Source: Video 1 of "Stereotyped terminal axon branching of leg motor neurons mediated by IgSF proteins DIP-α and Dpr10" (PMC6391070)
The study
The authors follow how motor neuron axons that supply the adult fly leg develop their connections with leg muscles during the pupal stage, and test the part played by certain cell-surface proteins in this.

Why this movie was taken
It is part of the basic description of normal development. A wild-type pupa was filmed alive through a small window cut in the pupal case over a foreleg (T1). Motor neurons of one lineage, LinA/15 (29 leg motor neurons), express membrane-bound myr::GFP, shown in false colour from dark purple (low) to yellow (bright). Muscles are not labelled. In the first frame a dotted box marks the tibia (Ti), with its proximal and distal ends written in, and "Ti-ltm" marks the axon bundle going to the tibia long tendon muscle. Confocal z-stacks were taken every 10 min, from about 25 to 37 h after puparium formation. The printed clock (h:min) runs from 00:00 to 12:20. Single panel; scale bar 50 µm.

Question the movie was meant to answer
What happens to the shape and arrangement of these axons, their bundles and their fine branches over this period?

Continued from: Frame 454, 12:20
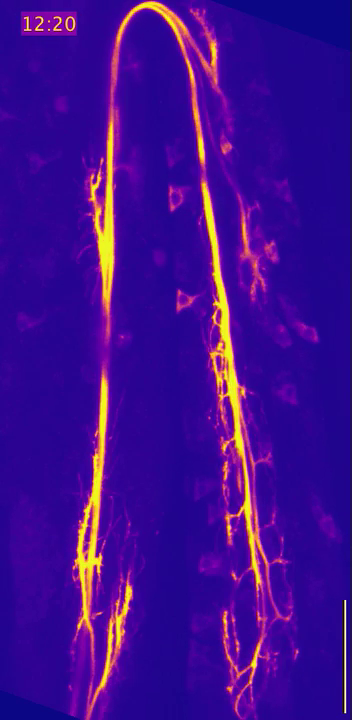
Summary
LinA/15 motor neurons send axons from the ventral nerve cord into the leg as shared bundles. Groups leave at set positions, and filopodia at tips and along shafts probably test nearby tissue, with some contacts kept and others withdrawn. At 00:00 (about 25 h) the femoral trunk, tibial bundle and two-armed Ti-ltm nerve already exist, but the tibial bundle bears only short sprouts. From 00:30 to 04:10 the axons add side branches along the tibia; one mid-tibial branch varies in brightness but holds its site, and linked arms enclose the first loop by 03:20. From 03:50 leg rotation makes tip growth harder to judge. From about 05:00 to 08:10 the nerve's bend moves roughly 100 µm away from the proximal femoral branches, so axons lengthen between them; the advance then slows. A slender strand to the distal Ti-ltm arm is distinct from 05:50 and persists through later turns. Ladder-like distal arms are visible from 05:10, and parallel strands along the main bundle from about 08:30. By 12:20 (about 37 h) the tibial axons carry loops and ladder-like arms, and the distal Ti-ltm arm ends in a small terminal arbor. The order of routes holds throughout.

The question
The axons keep their main routes, lengthen as the bend advances, appear to loosen into finer strands and elaborate their terminals. The movie answers this partly. Branch elaboration is clear: a nearly bare tibial bundle at 00:00 has side branches at 03:20 and a long series of loops and transverse arms at 11:30 and 12:20. Ti-ltm separation is well supported: both arms leave one fork at 05:00, a strand leaves just before it at 05:50, and it lasts to 12:20. Its progress toward the knee (06:00 to 09:10) and splaying of the main bundle are less certain because the leg turns. The movie cannot show which muscles are contacted or whether synapses form.

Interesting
1. The axons lengthen between fixed points. The bend lies about 120 µm from the proximal femoral node at 05:00 and 225 µm at 08:10, roughly 30 µm per hour, then advances at about 10 µm per hour to 12:20. The bend also advances in other pupae filmed from about 30 to 38 h and 40 to 50 h, in the first within a leg whose outline hardly moves, so rotation is not the main cause. Developing tissue may draw out axons already in place; fly larval nerves also elongate as the body grows (PMC3223219). I am fairly sure of the advance, but not of its cause. Three-dimensional tracking with photoconverted axon segments and labelled epidermis would test it.

2. Tibial branches form loops, first at 03:20 to 04:10 and clearest from 11:30 to 12:20. Branches of sister neurons may meet and adhere, or merely overlap around muscle. I am fairly sure that the loops recur, but not that the branches touch. Multicolour single-neuron labelling with super-resolution or electron microscopy would tell.

3. The Ti-ltm strand seems to unzip in both directions. It leaves the stalk about 8 µm before the fork at 06:00 and 20 µm at 09:10, and rejoins the distal arm about 16 µm beyond the fork at 07:10 and 30 µm at 08:20. Diverging tension or lost adhesion between axons could cause this. Confidence is moderate, since tilt changes the gap. Labelling single Ti-ltm axons, then cutting one arm, would test whether tension drives it.

